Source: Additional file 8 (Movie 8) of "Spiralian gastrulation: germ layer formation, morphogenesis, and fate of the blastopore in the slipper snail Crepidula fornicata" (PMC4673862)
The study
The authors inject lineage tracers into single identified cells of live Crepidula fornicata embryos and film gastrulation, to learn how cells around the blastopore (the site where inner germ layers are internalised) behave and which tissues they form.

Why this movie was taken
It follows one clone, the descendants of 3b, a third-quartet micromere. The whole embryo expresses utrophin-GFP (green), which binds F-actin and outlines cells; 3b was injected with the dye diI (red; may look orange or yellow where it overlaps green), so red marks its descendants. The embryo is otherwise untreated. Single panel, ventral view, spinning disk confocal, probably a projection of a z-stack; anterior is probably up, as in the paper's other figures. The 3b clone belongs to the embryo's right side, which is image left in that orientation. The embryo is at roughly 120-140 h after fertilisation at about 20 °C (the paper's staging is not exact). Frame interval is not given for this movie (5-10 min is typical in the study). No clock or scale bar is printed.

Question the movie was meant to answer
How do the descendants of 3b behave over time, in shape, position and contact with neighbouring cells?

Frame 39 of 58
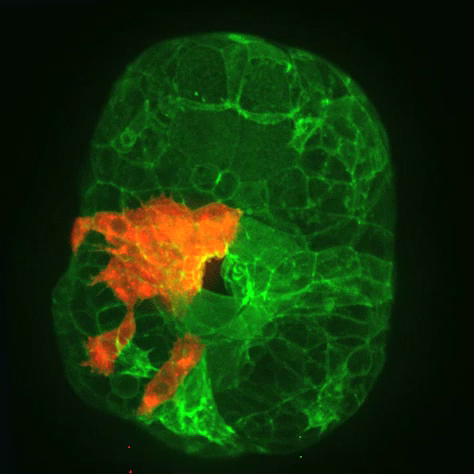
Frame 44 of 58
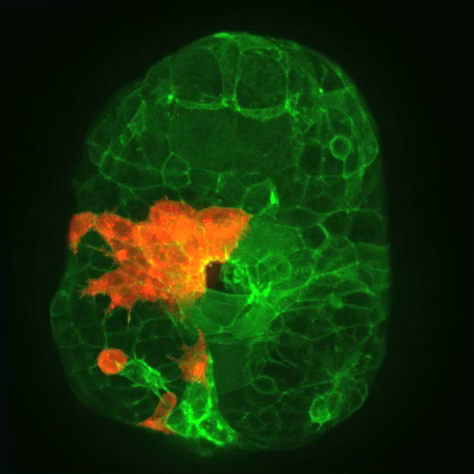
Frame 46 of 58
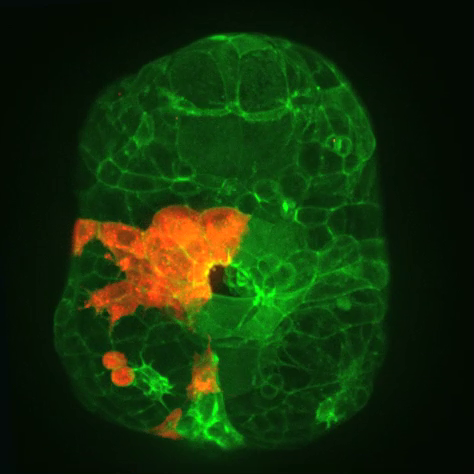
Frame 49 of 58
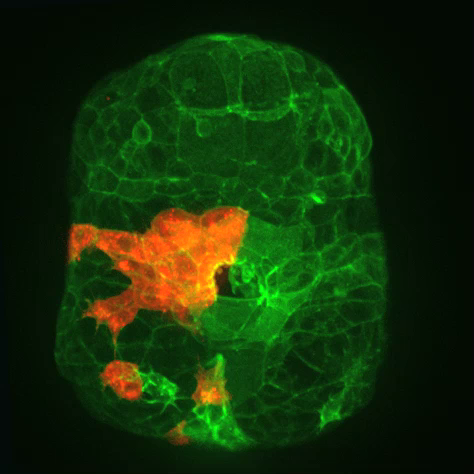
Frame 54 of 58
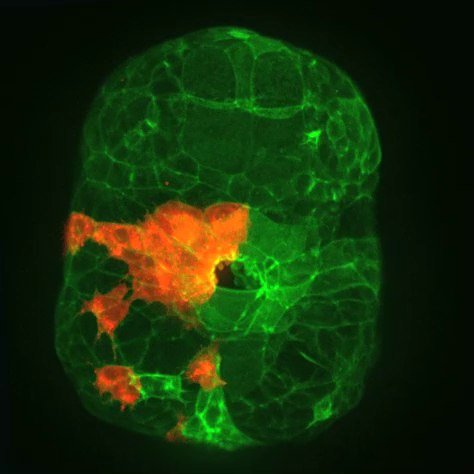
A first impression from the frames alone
A compact, F-actin-bright unlabelled body may travel rapidly through the head. Seen: a very bright utrophin-GFP body, much smaller than the head cells, lies in the anterior-left head around frame 39. It is nearer the midline at frame 40, nearer the clone at 41, beside the clone's medial corner at 43-44 with an elongated comma-like form, and further left at 46-51. Between frames 39 and 43 it covers several small-cell widths while the surrounding cell outlines move little. Inference: it could be one fast migratory cell, a dying cell or fragment being passed along, or loose material sliding over the surface. Successive bright division borders could also mimic travel, and another bright spot in the left head at frames 53-56 keeps that possibility open. The notes read the spot near the clone only as a local division. If it is one cell, it moves much faster than any 3b cell here.

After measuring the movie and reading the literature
Small actin-bright bodies move between snail head cells
In one live slipper-snail embryo, two small actin-rich bodies moved in bursts through the nearly still head, and a similar body moved in one other embryo; the source paper does not describe them, and whether they are crawling cells or dying cells is untested.

What these bodies are is not settled. The movie has no nuclear marker, depth or death dye, and the one test of mechanism I could run went against a bleb-fronted cell: body A's pale lobe lies ahead of the next step in 10 of 14 frames, and ahead of the step just made in 7 of 14.

What is seen is movement. At frame 40 a compact, saturated utrophin-GFP body appears below a fringed actin meshwork in the left head, joined to it by a short stalk. By the next frame it is 30 px away, about 15 um. It presses, comma-shaped, against a rounding neighbour at 43-44, leaves as that cell divides, jumps 23 px outward at 46-47 and pauses at a junction until 51. A likely but uncertain continuation runs to 58. A second body travels from the anterior meshwork at 53-58.

One left-head spot is present in 12 of 12 frames 40-51 and none in 6 of 6 frames 34-39, while surrounding tissue moves a median 1.4-3.4 px per frame. Real division borders stay put nearby. The first reader was wrong that the body is present at 39, that it reaches the midline, and that the spot at 53-56 suggests mere flashes. The speed claim holds only for two bursts: 7 of 11 secure steps are no faster than the fastest ordinary 3b step, 8.5 px.

In MOESM5 a round bright body leaves a junction on a tether and crosses about 60 px while tissue hardly shifts. MOESM4 has bright head bodies that split and mostly stay. So fast travel repeats in 1 of 2 comparable movies. Sampled frames of two earlier embryos show none, a weak control.

A small motile cell is my best guess (about 0.5), because of shape change and bursts against still tissue. A dying cell or fragment is a serious rival (about 0.3): a flank body here loses its pale lobes at frame 22 and its cap fades by 35, and first-quartet cells of this species are reported lost. Lineage is untested; no diI is detectable, and 4d is the first candidate because utrophin-GFP is strongest there.

The source paper discusses only 3a2/3b2 migration; its stills contain such spots without comment, and its 3b figure marks no mesenchyme in the head. Migrating 4d cells that look amoeboid are already known in Crepidula; what is left as new is a short track of unidentified actin-bright head bodies. Next test: 4d label, H2B and death dye, imaged faster than once a minute.

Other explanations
1) Dying cell or fragment, pushed or handed along: about 0.3. For: saturated actin, lobes, fragmentation and fading of the flank body; threads and pieces in MOESM4; no consistent lobe-first polarity; a later Crepidula paper says 1q2/1d1-derived cells are lost, possibly by apoptosis. Against: turns, bursts against still tissue, steady brightness for 12 frames.
2) Phagocyte carrying debris: about 0.08, untestable here.
3) Successive division borders mimicking travel: about 0.05. Real bright borders exist (x about 218 from frame 38; (259,197) and (295,217) at 46) but stay at junctions while the body coexists and moves away.
4) Loose material outside the embryo: about 0.07. It stays inside the outline, starts on a stalk and deforms against neighbours, but depth is unknown in a projection.
5) Drift or splice: excluded for 40-57; the 57-58 step includes a real 8-9 px shift and is overstated.

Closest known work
PMC3724503 (opened, passages) is nearest: Crepidula 4d fate map; 2mL2.2/2mR2.2 cells appear to move in an amoeboid fashion, with long filopodia, to the intestinal rudiment; 2mL1/2mR1 give two cells under the apical organ and scattered mesenchyme. Same: small migrating cells, same genus. Differs: ventral midline path, filopodia; no tracked speed or actin-bright head bodies in the passages read. Left as new: only a track of actin-bright bodies in the head, of unknown lineage. PMC4673862 (opened): same movie; reports 3a2/3b2 migration, not these bodies. PMC5603038 (opened, passages): 1q2/1d1 cell loss, perhaps apoptosis; supports the dying-cell rival. PMC4328143 (opened, passages): zebrafish stable-bleb cells with rear actomyosin and bleb-like front, 8.5 um/min in vivo; a loose analogy, weakened by my polarity test.

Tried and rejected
Lobe-first (bleb-front) movement: tested, not supported for A (10 of 14 next steps, 7 of 14 previous steps), too few for B. 'Much faster than any 3b cell': kept only for the 30 and 23 px bursts. Frame 39 as the start: it is a meshwork. Spot at 53-56 as local flashes: it is a second moving body coexisting with A. Automatic linking at 56-57 jumped from A to B; A's last two points were set by eye. MOESM4 right-hand and late left-hand tracks wandered or locked to another piece and are not used as evidence of travel. MOESM5 track after frame 22 is low contrast, with later embryo movement, and not used. Literature searches (titles and abstracts only) found no report of such head bodies in a gastropod embryo.

